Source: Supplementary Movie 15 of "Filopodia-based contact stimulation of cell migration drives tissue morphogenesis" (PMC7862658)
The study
The authors culture pupal Drosophila testes outside the animal and film the nascent myotubes (young muscle cells) that spread over the testis surface from its base towards its tip. They use drugs, RNAi and laser ablation to ask what controls the movement of these cells.

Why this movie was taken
It belongs to the laser ablation experiments. Neighbouring myotubes were destroyed with a laser so that two adjacent myotubes were cut off from the rest of the cell sheet. The testis was dissected 33 h after puparium formation; no RNAi or drug is mentioned for this experiment. htl-Gal4, which is active in myotubes and pigment cells, drives LifeAct-EGFP (white/grey, labels actin filaments) and Myr-RFP (magenta, a membrane marker). Single panel, spinning disc microscopy; long-term films were taken as one z-stack every 5 min. The printed clock runs from 0 to 420 min. Scale bar 50 µm.

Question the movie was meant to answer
How do two myotubes that touch only each other behave over time, in their shape, protrusions, position and distance from one another?

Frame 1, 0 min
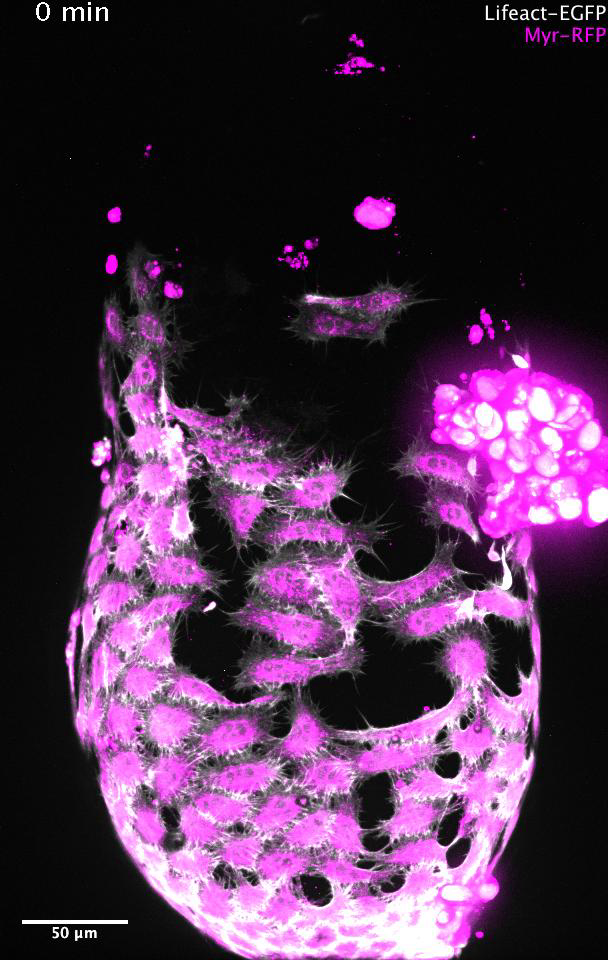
Nascent myotubes, the multinucleate precursors of the testis muscle sheath, are spreading as a loosely connected sheet over the pupal testis, from its base toward its tip. Normally they advance together, exploring the surface with actin-rich filopodia while holding on to their neighbours, in part through cadherin adhesions known from other work. LifeAct-EGFP reports the filaments that build and pull on these protrusions, and Myr-RFP outlines the membranes; the dark ovals inside many cell bodies are probably nuclei.

Ablation has left two myotubes stranded tipward of the sheet, with only each other to touch. This tests whether one neighbour is enough to orient protrusions and sustain directed movement, or whether the pair drifts, stalls or separates without the collective. The two lie side by side, elongated across the testis axis, with filopodia on their free edges and ends and strong actin along part of one cell's tipward edge. RFP-rich fragments nearby are probably remains of destroyed cells.

The remaining sheet is dense near the base but open toward its front, where myotubes bristle with filopodia. Smooth, concave, actin-rich edges span several gaps, suggesting tension between anchored contacts. One frame cannot show which way anything is moving.

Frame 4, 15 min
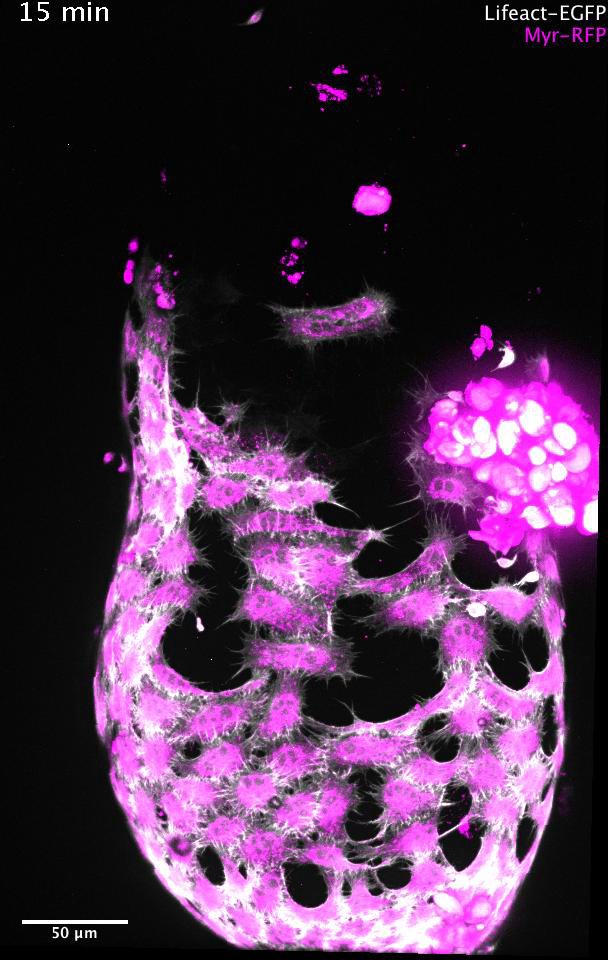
The isolated myotubes are pulling closer together rather than separating. The tipward cell loses the bright actin patch at one end within the first 5 min, but that end does not withdraw: it stays out as a tapering, filopodia-bearing process. By 10 min actin gathers at its other end instead, and that end draws in by several µm, so grip has probably weakened there. The narrow space between the two cells then closes, and by 15 min they form one compact bar with filopodia around its outer rim. Actin and small slits still mark the line between them, which speaks for closer adhesion rather than fusion. Freed from other neighbours, each cell probably stabilises its grip mainly where it meets its partner. The pair shows no clear advance toward the tip, and the whole testis shifts, so small displacements are unreliable.

In the sheet, the large concave edges persist while filopodia continue to probe the gaps. One broad, actin-rich bridge between neighbouring cells narrows to a taut strand, consistent with contacts under tension. Near the base, a membrane-rich connection breaks down into fragments, leaving a thin actin strand across the opening; whether a damaged cell died there is uncertain.

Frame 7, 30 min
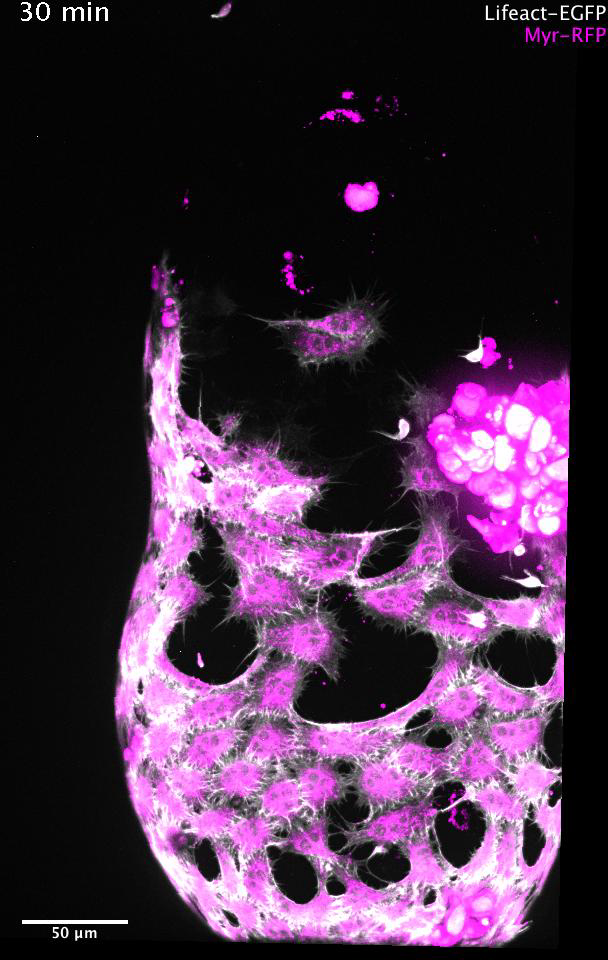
The isolated myotubes remain together and contract into a more compact pair, without advancing clearly toward the tip. Over 15 min their shared bar shortens along its length and broadens. Both cell bodies, with separate groups of dark probable nuclei, can be distinguished again, which favours adhesion over fusion. Filopodia still fan out around most of the rim, but one end draws in and leaves a long, thin actin process. This is probably a retraction fibre or a lingering anchor to the surface: the body withdraws when most adhesions there let go, while the last ones hold. Contact with the partner may be favouring mutual retention over spreading, though this movie alone cannot show that.

In the sheet, a stretched myotube beside the large gap similarly shortens and rounds up, while the strand tying it to a tipward neighbour thins but persists. The concave, actin-rich edges also endure, so tension appears to be redistributed among contacts as individual cells change shape.

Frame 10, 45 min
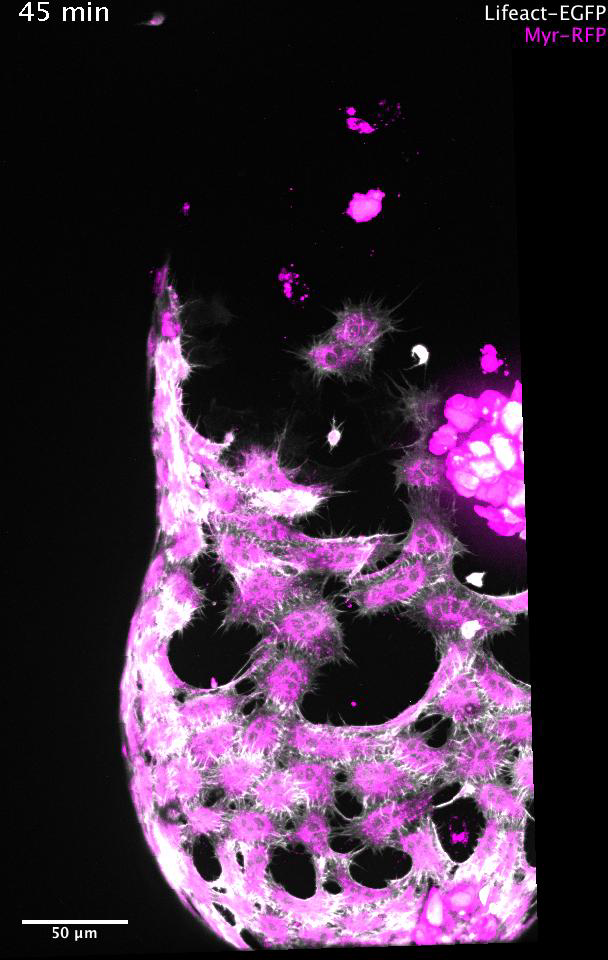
The isolated myotubes release their remaining anchor and rearrange around their shared contact, without moving clearly toward the tip. The long actin process persists at 35 min but is gone by 40 min, supporting the retraction-fibre reading: its last grip on the surface probably failed. The pair then rounds into a compact oval, and by 45 min the two bodies lie more nearly end to end, oblique to the testis axis, with a notch beside their narrowed contact. They stay attached while filopodia radiate from both cells' free margins. With protrusions pulling in many directions, probably little net force favours the tip.

In the sheet, facing myotubes extend filopodia and draw together across a small opening near the front, narrowing it while its long actin cable persists. The largest gap stays open, with its concave actin edge intact. Small, bright cells that shift position and lose their tails appear to be a separate motile population; their identity is uncertain.

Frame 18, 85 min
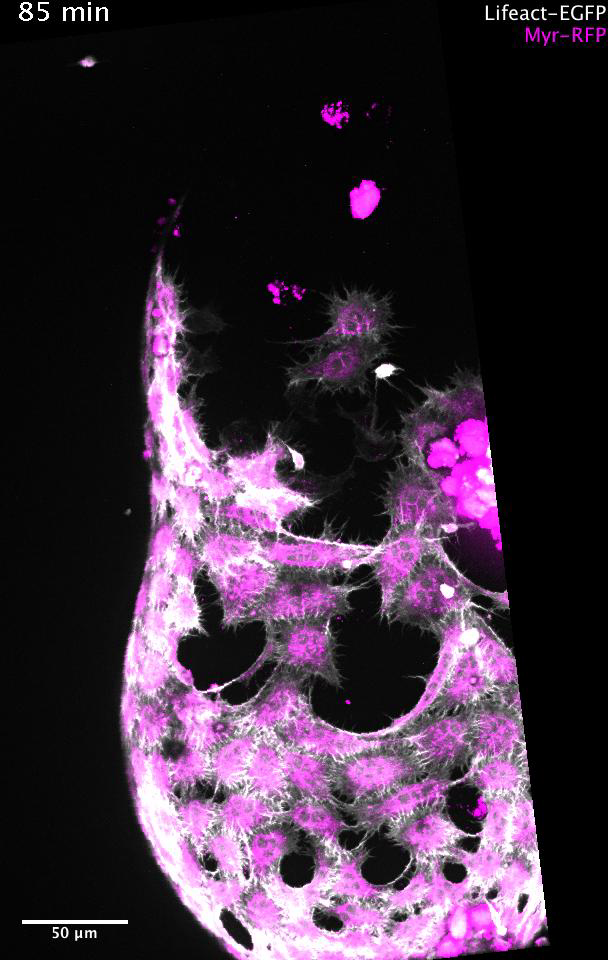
The isolated myotubes keep rearranging around each other instead of migrating. They turn from oblique to nearly in line with the testis axis, while their bodies stay about the same distance apart and make no clear advance toward the tip. By 80 to 85 min each is rounded and separately ringed by filopodia, and their contact has loosened to a narrow zone. This makes fusion still less likely. With nearly every margin free, protrusions on all sides probably cancel, while adhesion to the partner prevents dispersal.

The connected myotubes do make progress. Those in the column beside the largest gap shift tipward by roughly 15 µm, and the arm across from the pair spreads its filopodia-rich front. One elongated front cell draws its broad, bright end into a thin strand still attached to its neighbour, so contacts hold under tension. Several small gaps near the base shrink and round up, probably through protrusion into the openings and contraction of their actin-rich rims; the largest stays open.

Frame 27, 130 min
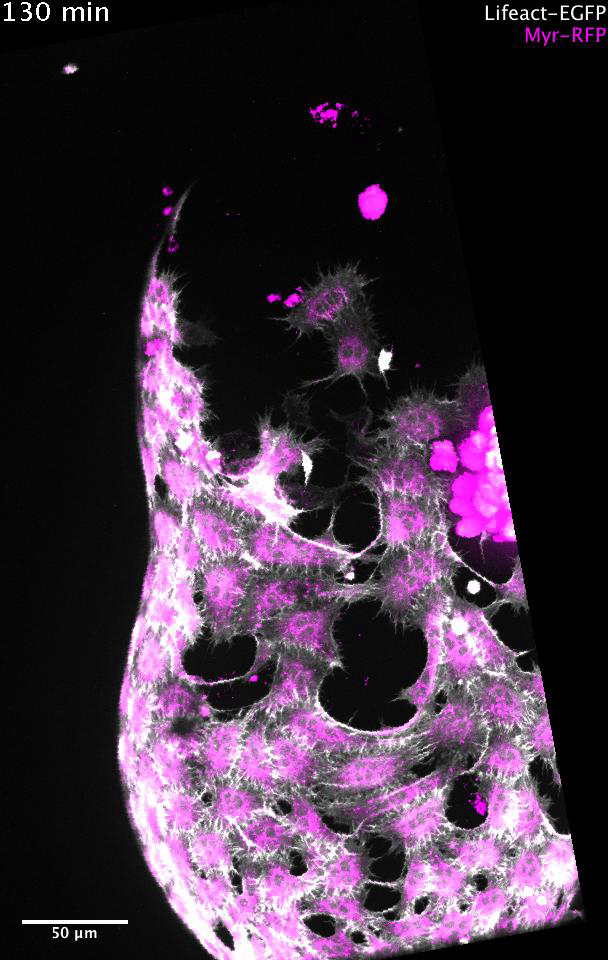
The isolated myotubes begin to advance as they reorient and stretch apart without letting go. The tipward cell swings sideways, toward the nearby debris, and spreads a broad, filopodia-rich margin. Its partner narrows and trails a thin process toward the base. Their centres separate by about 5 µm, to roughly 27 µm, joined by a tapered neck, so each cell is probably pulling on its own free side while adhesion holds them together. From about 115 min the pair as a whole shifts roughly 6 to 10 µm tipward, the tipward cell leading, while the debris on that side moves only 1 to 2 µm. This gain is therefore larger than the drift, although one such step does not show lasting direction.

The sheet advances by a similar amount. Myotubes in the arm nearest the pair file tipward by roughly 7 to 14 µm, staying in contact. At the tipward side of the largest gap, a myotube extends an actin-rich process that meets the opposite cell by about 110 min and persists. The gap narrows, while myotubes along its basal side stay elongated around it, probably under tension. Nearer the base, one round opening shrinks and another becomes crossed by actin-rich strands.

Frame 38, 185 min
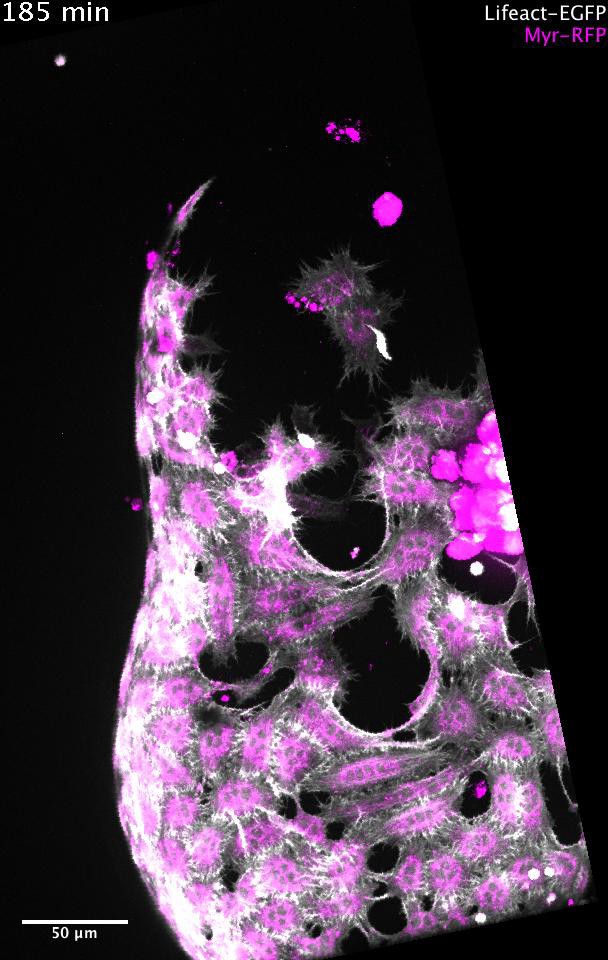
The isolated myotubes draw back together and keep creeping tipward, so the stretch at 130 min was a swing, not the start of separation. The basal cell's trailing process thins and then withdraws, its body moves up to the partner by well over 10 µm, and the neck broadens. Centre spacing falls from about 27 to 20 µm by 155 min and then holds. By 185 min the pair is fringed with filopodia around nearly every free margin. Probably the contact re-expanded once the basal anchor let go. Because the leading cell holds its ground while the rear cell closes up, the pair nets roughly 7 to 9 µm tipward, more than the few µm of debris drift. RFP-rich fragments now meet the tipward cell's side, and a small, bright spindle-shaped cell slides onto the basal one.

The neighbouring column files tipward by roughly 5 to 15 µm, so pair and sheet move by comparable amounts here. In the sheet near the front, the strand splitting a gap disappears by 140 min, and the merged opening rounds into one smooth, actin-lined arc, as expected when tension on the rim is no longer divided. Beside the largest gap, a myotube elongates along the earlier bridge to the opposite column, reinforcing it; the gap itself persists. Near the base, one opening narrows further.

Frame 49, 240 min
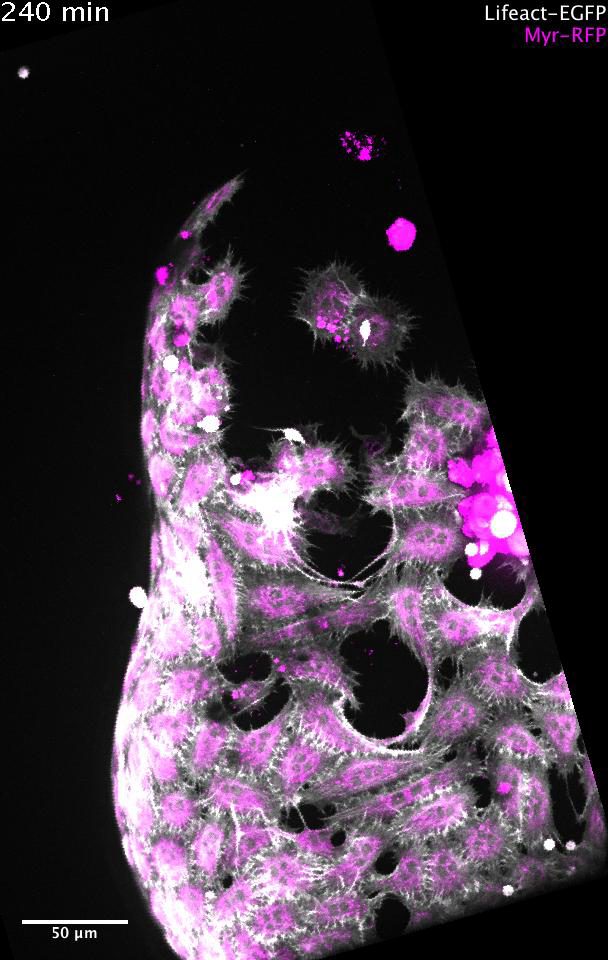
The isolated myotubes swap a trailing shape for a side-by-side one while holding their place as the tipward debris closes on them. The basal cell's process toward the sheet narrows but holds until about 220 min, then shortens and is gone by 240 min. That cell swings up beside its partner and rounds, turning the pair oblique. Probably its basal grip failed while cell-cell adhesion held: the centres stay roughly 20 to 23 µm apart, and actin now marks the boundary between two distinct bodies, again arguing against fusion. Filopodia ring both free margins, so each cell probably pulls outward in several directions. The pair settles back by about 3 µm in the field, yet the large debris fragment moves some 12 µm toward the base, so relative to it the pair gains about 9 µm. If that debris lies on the testis surface, the two are still moving over it. RFP-rich fragments come to overlie the tipward cell near the contact; whether they are taken up is unclear.

The neighbouring column gains roughly 10 µm tipward relative to nearby debris, so by this kind of yardstick pair and sheet are alike. In the sheet, a cellular partition between two small openings thins to strands as they merge, while the largest gap shrinks modestly and a filopodia-rich myotube borders it.

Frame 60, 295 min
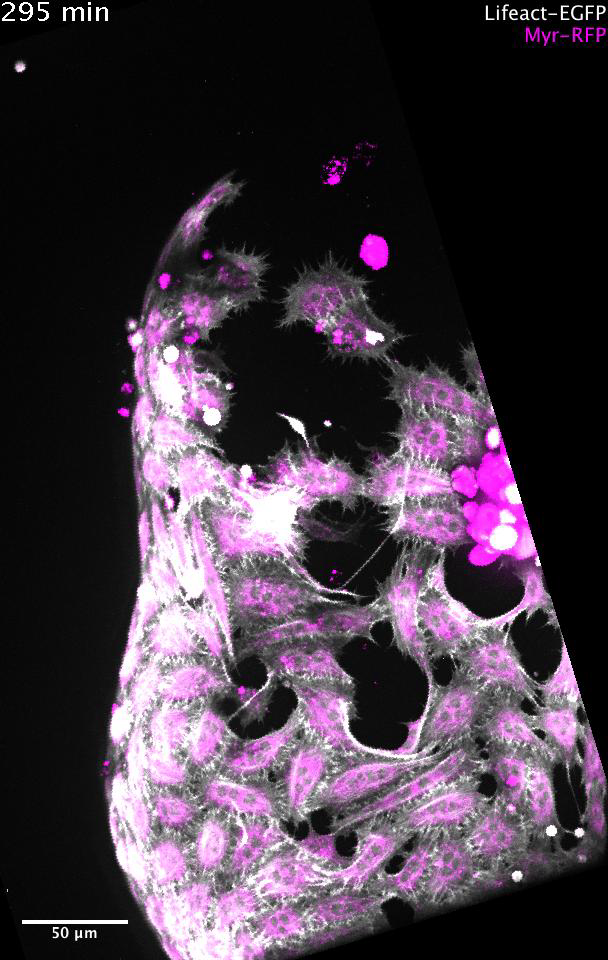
The isolated myotubes stay attached, but the pair is losing its isolation as the sheet closes in from both sides. The centres remain roughly 18 to 23 µm apart, and actin-rich spikes still line their contact. From about 250 to 260 min the basal cell's outer end points toward the nearest column, where filopodia from both sides meet or nearly meet and stay close through 295 min. This may be first re-contact, though overlap cannot prove adhesion. Across the clearing, an arm myotube spreads toward the pair, narrowing the gap to roughly 10 µm. Movement from here can no longer be credited to the pair alone. In the field the pair stays put while the large debris fragment moves about 8 µm toward the base, so whether the cells travel over the surface depends on what that debris is attached to.

The RFP-rich fragments shift from the tipward cell to its partner, and several come to lie along the basal cell's rear edge as discrete bodies. The pair is probably passing over them, or carrying them rearward on its surface, rather than digesting them. The compact bright body over the basal cell shifts to its outer edge, perhaps as a motile cell.

In the sheet, the cable at the front gap peels from the column and straightens into a thin strand, consistent with tension. Myotube processes pinch a small opening off the largest gap.

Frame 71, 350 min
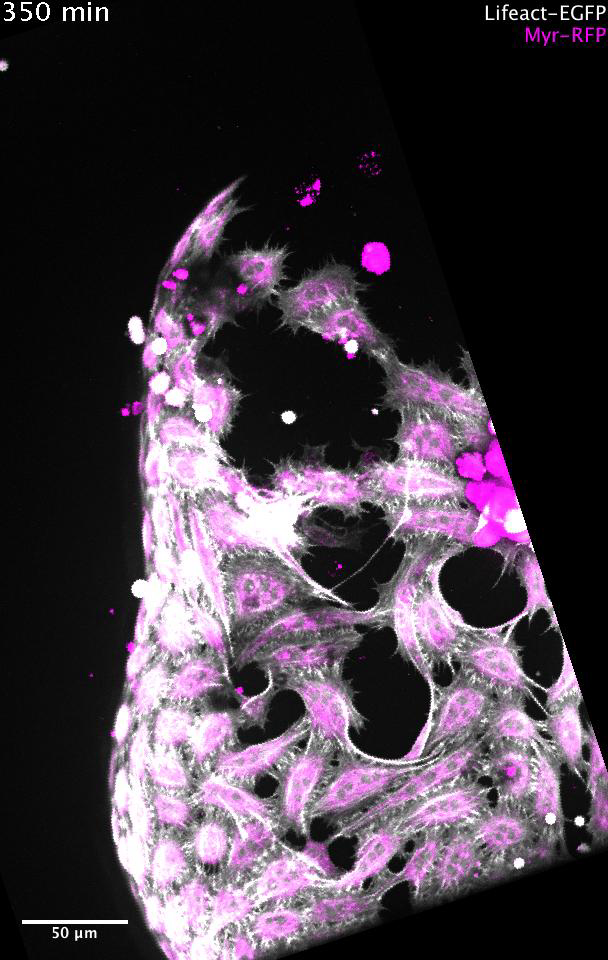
The isolated myotubes are being drawn back into the sheet, mainly because their neighbours reach them. On the column side, the thin filopodial link to the basal cell thickens into a short actin-rich bridge that persists through 350 min, strengthening the case for real re-contact. On the other side, the arm myotube pushes its fringed margin forward, then its body follows by 350 min; its filopodia now meet or nearly meet the tipward cell's. The pair itself moves little: the two bodies end about 18 µm apart, actin spikes still line the boundary, and the gain relative to debris is about 5 to 6 µm, half of it debris drift. From about 310 min some RFP-rich fragments stick out beyond the basal cell's rear edge. At least these were not engulfed.

The spindle-shaped cell in the clearing loses its tails and rounds up, as does the bright body on the basal cell; both are probably motile cells detaching or dying.

In the sheet, the thin processes that pinched off part of the largest gap give way between 315 and 320 min, so the openings rejoin beneath a smooth actin rim, probably under tension. Closure is therefore reversible.

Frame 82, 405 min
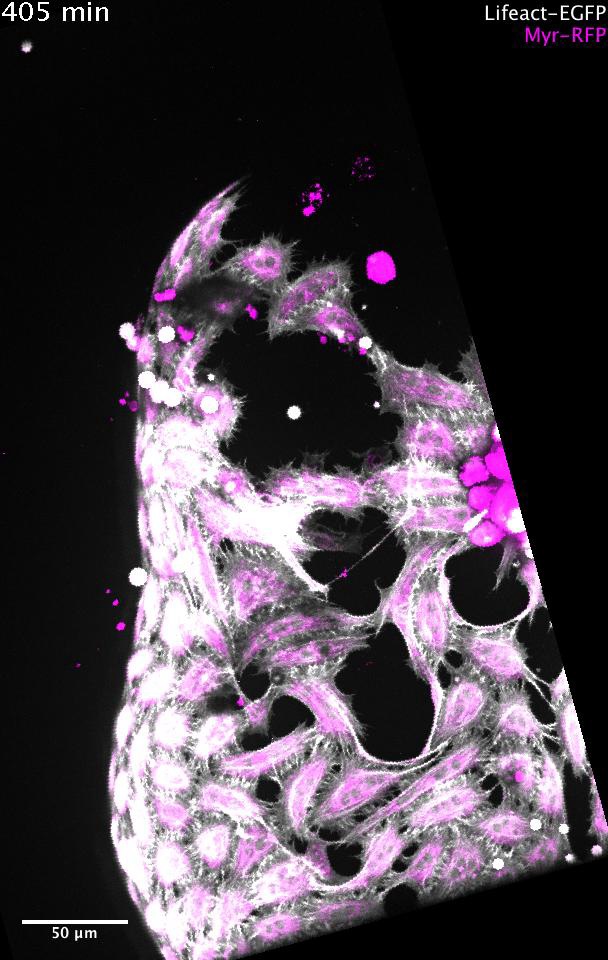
The isolated myotubes remain attached to each other and are now built into a chain with the sheet, without a clear gain toward the tip. The tipward cell changes shape: it elongates obliquely and pushes a pointed, filopodia-bearing corner back into the clearing on the basal side, while its other end stays close to the arm myotube. Its partner keeps its actin-rich bridge to the column, and the two bodies stay about 18 µm apart. The margins of the pair are no longer alike. The edges running from the tipward cell to its corner and to the bridge become smooth and concave, with only short spikes, while longer filopodia persist on the tipward side. Similar smooth rims elsewhere in the sheet span anchored contacts, so tension between the new attachments is a likely cause. Contact with the arm remains uncertain because the filopodia overlap.

The neighbouring column also advances little now, so the pair's lack of progress here is not specific to its isolation.

In the sheet, the thick actin cable at the front gap draws back toward its cell body, consistent with contraction after losing grip, while the thin strand across the opening persists. The largest gap tapers at its tipward end as bordering myotubes approach, but its smooth basal rim endures, probably still under tension.

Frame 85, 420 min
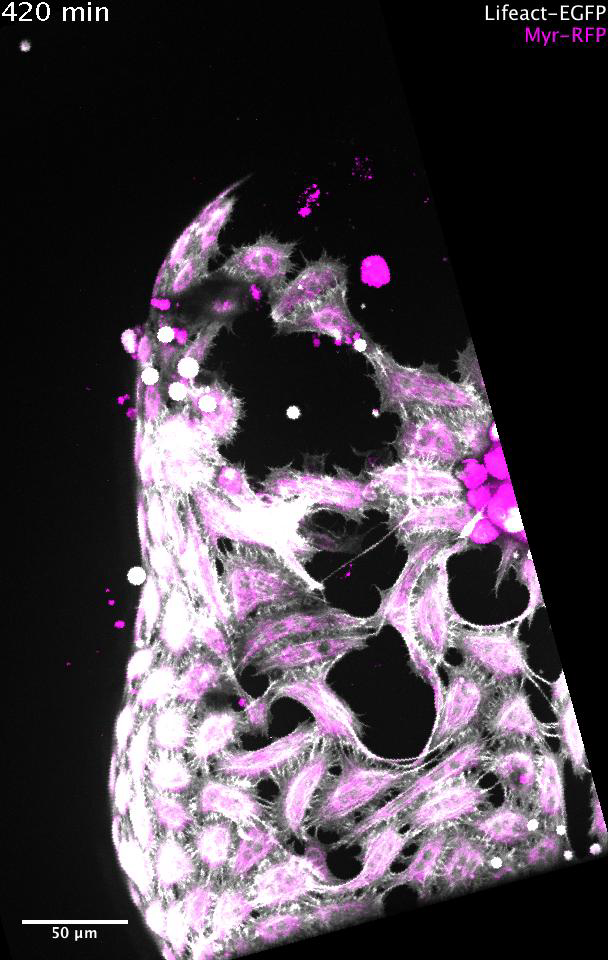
The isolated myotubes end the movie still attached, linked to the column and no longer travelling. Over this interval the tipward cell draws back the pointed corner it had pushed into the clearing. The corner holds until 410 to 415 min, then retreats by roughly 5 µm and becomes blunter and more actin-rich, as expected if its grip failed and the cortex contracted. The two bodies stay about 18 µm apart, actin spikes still line their boundary, and the bridge to the column persists. Spreading toward open space was therefore temporary, like earlier extensions.

In this single experiment, mutual contact keeps the two cells together and motile. Their clearest tipward steps came while they were still isolated, between about 115 and 185 min, so one partner is compatible with some net movement, in bouts and with much turning. Whether this is weaker guidance than in the intact sheet cannot be settled from one pair. The late re-contact with the sheet limits any reading to earlier times.

In the sheet, myotube tips beside the largest gap withdraw slightly, widening it by a few µm, so the tapering noted at 405 min was not steady closure.

